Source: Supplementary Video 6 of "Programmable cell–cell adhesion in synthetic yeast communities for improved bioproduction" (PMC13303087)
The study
The authors build budding yeast (Saccharomyces cerevisiae) strains lacking seven native flocculation and agglutination genes (007Δ), add back chosen adhesion genes, and combine them with pairs of auxotrophic strains meant to feed each other.

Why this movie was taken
It is one of a set of time-lapses of cross-feeding pairs with or without the flocculation gene FLO1, whose surface protein binds mannose on neighbouring cells. Here both strains express FLO1. Green: cell 1, 007Δ met14Δ FLO1 sfGFP (methionine auxotroph). Red: cell 2, 007Δ trp4Δ FLO1 mRuby2 (tryptophan auxotroph). The colours mark strain identity. The strains were mixed for 1 h in minimal medium and imaged under a coverslip at 30 °C, as a single merged-colour panel (Nikon Eclipse Ti, 20× objective, described as confocal). Images were taken every 30 min; the caption says 36 h. No clock or scale bar is visible in the frames supplied, so the time of individual frames is unsure.

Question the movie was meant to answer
How are the two strains arranged, and how do their numbers and positions change over time, if at all?

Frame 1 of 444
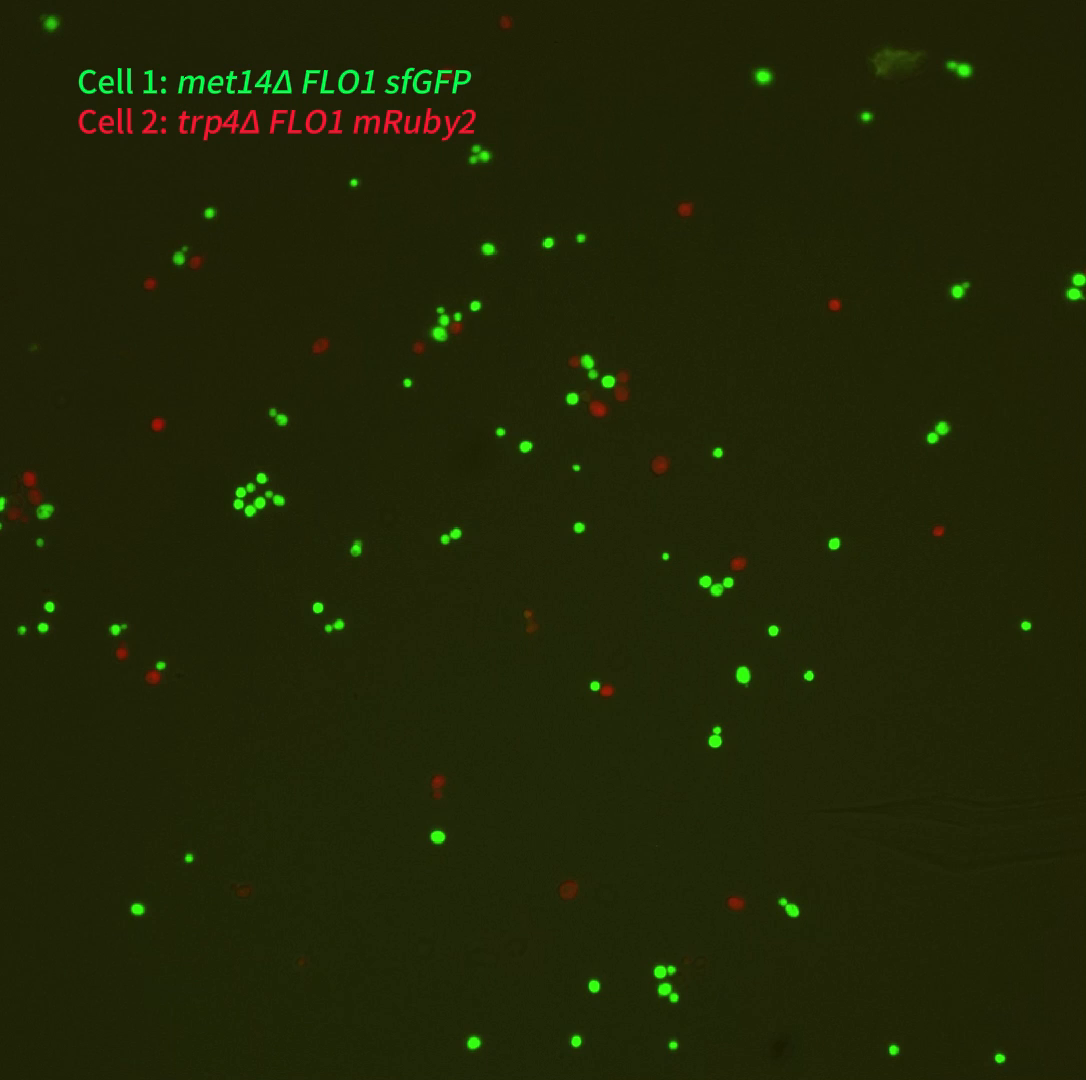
Two budding yeast strains share minimal medium, and each lacks an amino acid the other can make. The met14Δ cells (sfGFP) lack APS kinase, so they cannot assimilate sulfate into methionine. The trp4Δ cells (mRuby2) are blocked in tryptophan synthesis after anthranilate. Sustained growth should therefore require each strain to take up what its partner releases, and in open medium those molecules dilute with distance. Both strains carry Flo1, a wall-anchored lectin that binds mannose chains on neighbouring cells, normally with calcium. Because mannose coats all yeast walls, Flo1 should join like and unlike cells without preference. The movie probes whether this adhesion keeps partners close enough to feed each other.

The community now is sparse and mostly dispersed: many single cells, pairs and a few small groups. Mixed contacts exist, including a loose central group of both strains and several two-strain pairs, and roughly a third of the trp4Δ cells or clumps lie against or almost against met14Δ. One group of about nine cells, however, contains only met14Δ. Visible met14Δ cells outnumber trp4Δ by less than three to one (about 80, counting buds, against 30), although faint mRuby2 may hide some of the latter. Several met14Δ cells carry small buds, which could be growth on stored methionine or buds stalled by starvation. One frame cannot separate Flo1 bonds from unseparated mothers and daughters or chance proximity.

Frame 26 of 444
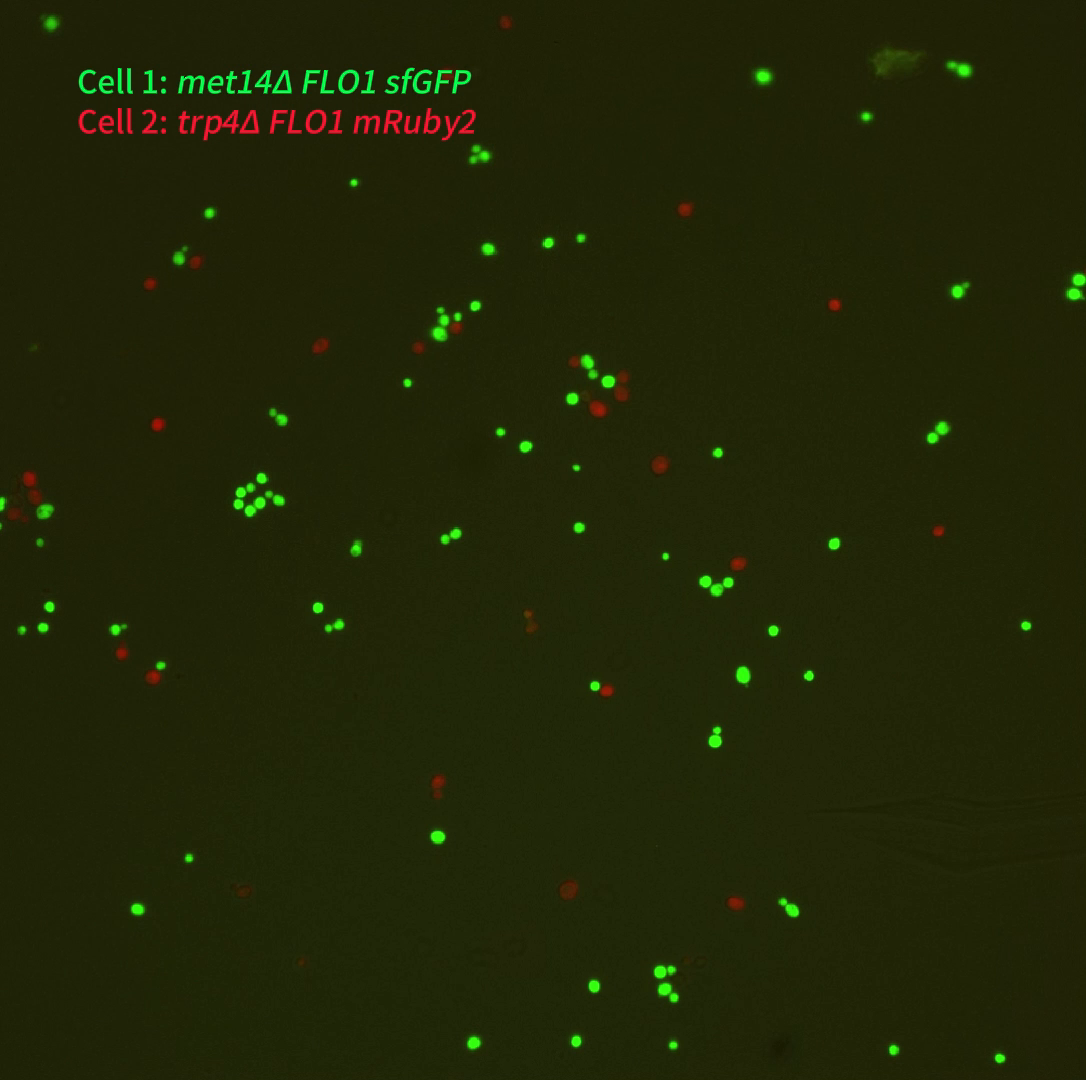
The community is unchanged, and that says nothing about its physiology: the movie is still holding its opening image, so no experimental time has passed. The met14Δ buds are exactly as large as before, and neither stalling, lag nor starvation can be read from their stillness.

The same holds for adhesion. Every cell keeps its place, in groups and alone, but a held image cannot show whether Flo1 grips a partner or whether settled cells drift. What the image does give is the starting layout: after an hour of mixing, most cells have not flocculated, and contact between the strains is limited to a few pairs and small groups. Any Flo1 effect would have to work from these few contacts, since yeast cannot swim and Flo1 binds only walls that touch. Whether touching a trp4Δ cell helps met14Δ to grow must wait for the next real image.

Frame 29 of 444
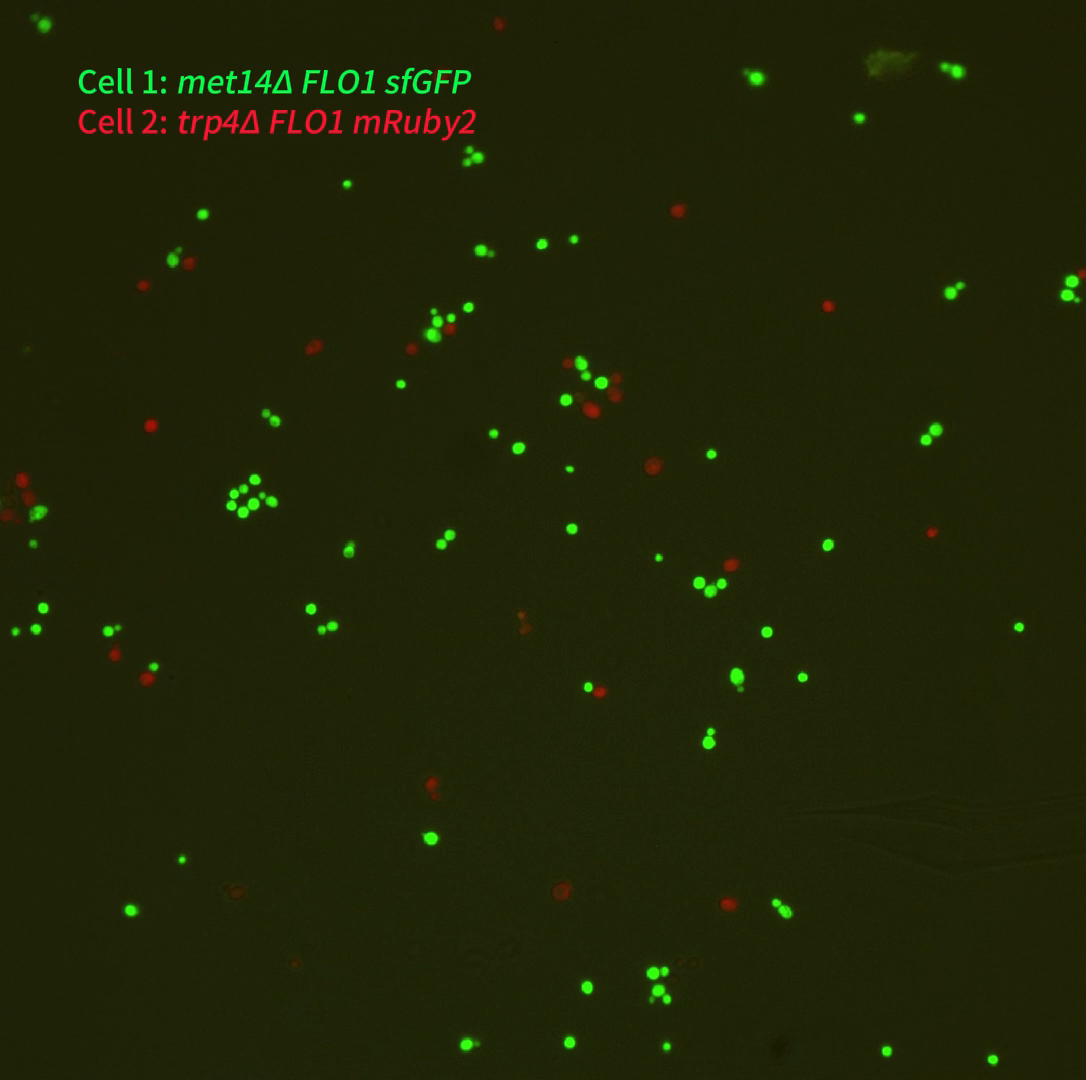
Some met14Δ cells are starting new buds, so this strain is active in the cell cycle within the first half hour of imaging. At least four previously smooth cells, including the lone one above the central mixed group, now carry a small sfGFP-bright bud, and several existing buds look larger, which favours growth over stalled buds. The changes appear together over one 30-min imaging step, a plausible time for a bud to emerge. A slight focus change could have exposed hidden buds, but probably not on so many separated cells.

Because several budding cells touch no trp4Δ partner, contact is not needed to begin this cycle. They probably draw on methionine or sulfur stores such as glutathione, although methionine or another sulfur compound diffusing from trp4Δ is possible. I see no clear new buds on trp4Δ. The whole field shifts together, so the cells keep their neighbours, and Flo1 bonding remains untested.

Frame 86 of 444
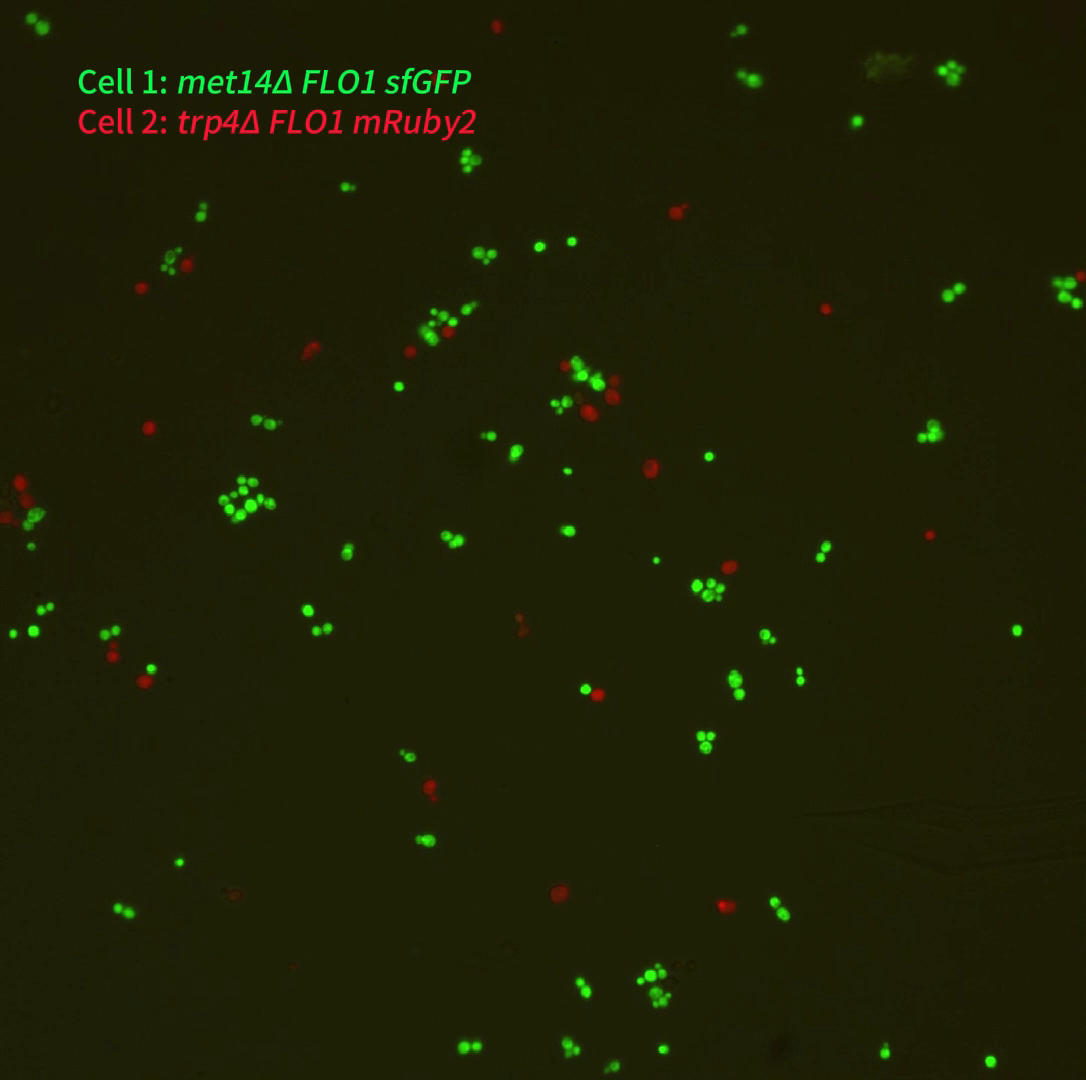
The met14Δ strain is budding slowly while trp4Δ barely advances. Over about 5 h, buds have grown to near mother size and some met14Δ lineages have begun a second round: below the two-lobed trp4Δ cell, a lone mother made a daughter, and both now carry buds. Yet the area covered by met14Δ is only about a quarter above the start, which looks like residual growth. In other work met14Δ alone on sulfate shows only such residual growth (PMC10729969), so stores could suffice here. Contact does not predict it: several isolated met14Δ cells budded, whereas one touching a trp4Δ cell did not. Only one or two trp4Δ cells show small new buds, so tryptophan supply probably limits this strain.

That same daughter left its mother and drifted past the trp4Δ cell without sticking. Settled cells can therefore move, and Flo1 did not hold this pair, perhaps because of low surface Flo1 or poor contact. The all-met14Δ group enlarged by division in place, so single-strain patches are forming beside mixed ones. Dimmer sfGFP could reflect growth dilution or bleaching.

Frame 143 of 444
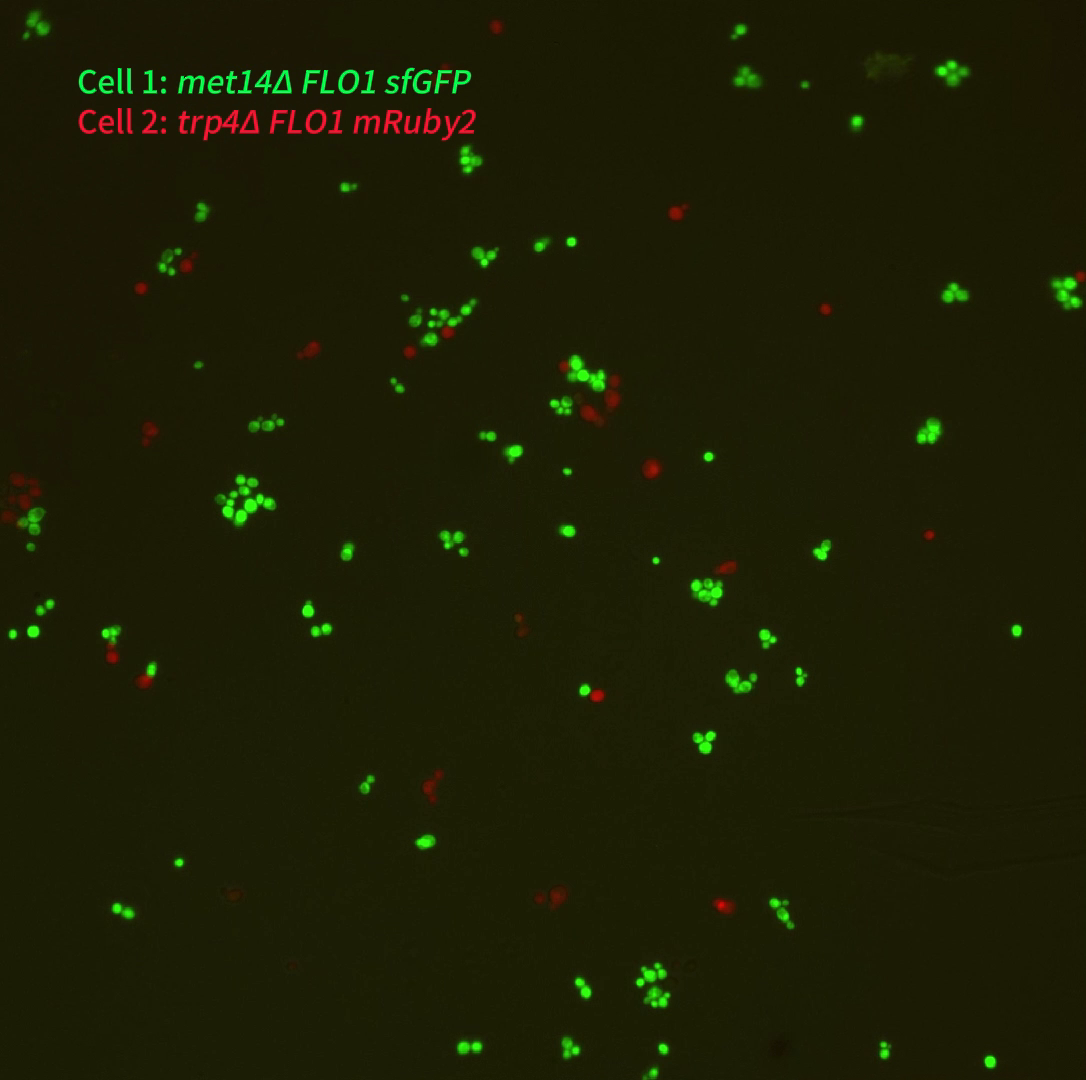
The trp4Δ strain has now entered the cell cycle, so the "barely advances" of my last note described a longer lag. Over about 5 h, several trp4Δ cells formed buds, including isolated ones and one in the central mixed group. The trp4Δ patch beside met14Δ at the field's edge roughly doubled in visible cells, although some may have entered from outside. Tryptophan leaking from met14Δ cells could explain the delay, but so could slow use of internal stores.

The met14Δ strain, meanwhile, has gained only about a fifth in covered area, no faster than before. That fits stores running low before much sulfur or methionine arrives from trp4Δ. Contact still does not decide who grows: a met14Δ–trp4Δ pair stays touching without either cell budding, while several separated cells of both strains bud. Some met14Δ groups gained cells, but many singles remain unchanged, perhaps quiescent or damaged.

Growth mostly enlarges existing neighbourhoods. Yet met14Δ cells have separated from the mixed group above the central one, and the drifting daughter, now budded, moved farther away, so Flo1 retention looks incomplete.

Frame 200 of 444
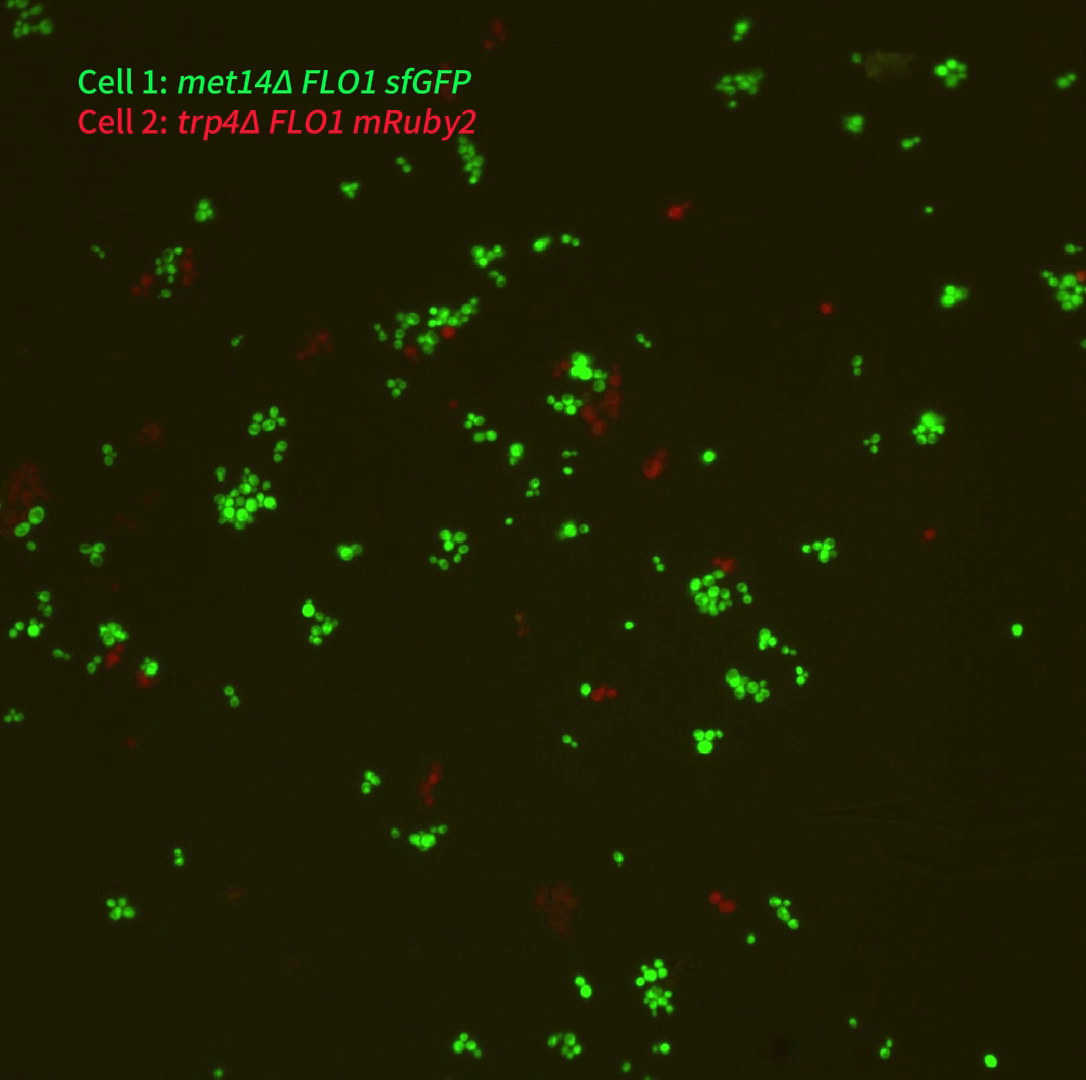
Both strains are now multiplying, and met14Δ has sped up: its covered area grew by about 60% over 5 h, against a fifth in the 5 h before. This follows the start of trp4Δ budding, and the sustained growth of both fits mutual feeding, although remaining stores and arriving cells cannot be excluded. The sulfur need not travel as methionine: in other work met14Δ cells grow on hydrogen sulfide released by neighbouring yeast (PMC10729969), because their block lies before sulfide. The trp4Δ group near the lower edge expanded from a few cells into a patch touching no met14Δ, so any tryptophan it receives must diffuse through the medium. In the met14Δ–trp4Δ pair that had been inactive, trp4Δ budded while its met14Δ partner stayed single. The all-met14Δ group and the large met14Δ group beside trp4Δ both grew, so contact still shows no clear advantage.

The met14Δ strain is also dispersing. Small single cells and budded pairs appear in previously empty gaps, some shifting or vanishing before others settle and bud. They are probably released daughters, carried by fluid or arriving from outside the field or focal plane. "Growth mostly enlarges existing neighbourhoods" was therefore incomplete: Flo1 is not retaining every met14Δ daughter. Within the central mixed group, the strains expand as adjoining single-strain sectors, as expected when most daughters stay beside their mothers.

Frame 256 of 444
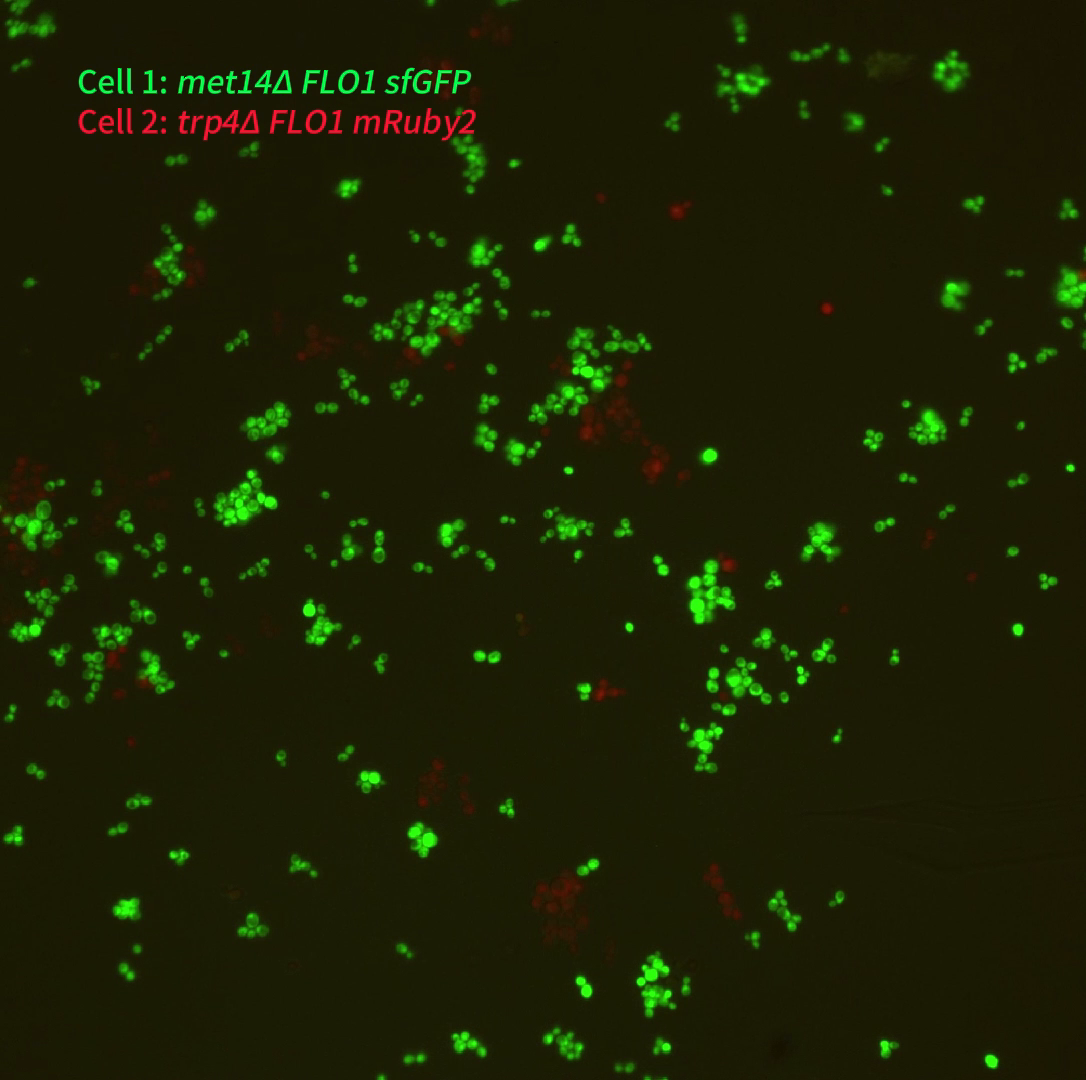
The community is in its fastest growth so far, with met14Δ gaining most: its covered area nearly doubled in 5 h. The met14Δ lineages enlarged existing groups and filled many gaps, both near trp4Δ and away from it. The trp4Δ strain also grew: a pair with no met14Δ touching it became a short chain, and its sector in the central group spread toward a neighbouring trp4Δ cluster. Continued growth of both makes exchange through the shared medium more likely, though residual stores are not excluded.

The inactive met14Δ cell touching trp4Δ finally budded, so it was arrested rather than dead; whether its neighbour fed it is unknown. Other met14Δ singles remain undivided and bright beside dimmer dividing lineages, which favours growth dilution of sfGFP over bleaching, since bleaching should dim both. One of these, beside the central trp4Δ sector, has widened by about a quarter without a bud, so it is probably swelling while its cell cycle is arrested.

Many met14Δ daughters sit loosely spaced around their parent groups, and some pairs still drift. Flo1 adhesion therefore looks weak here, with mixing mainly where expanding sectors meet.

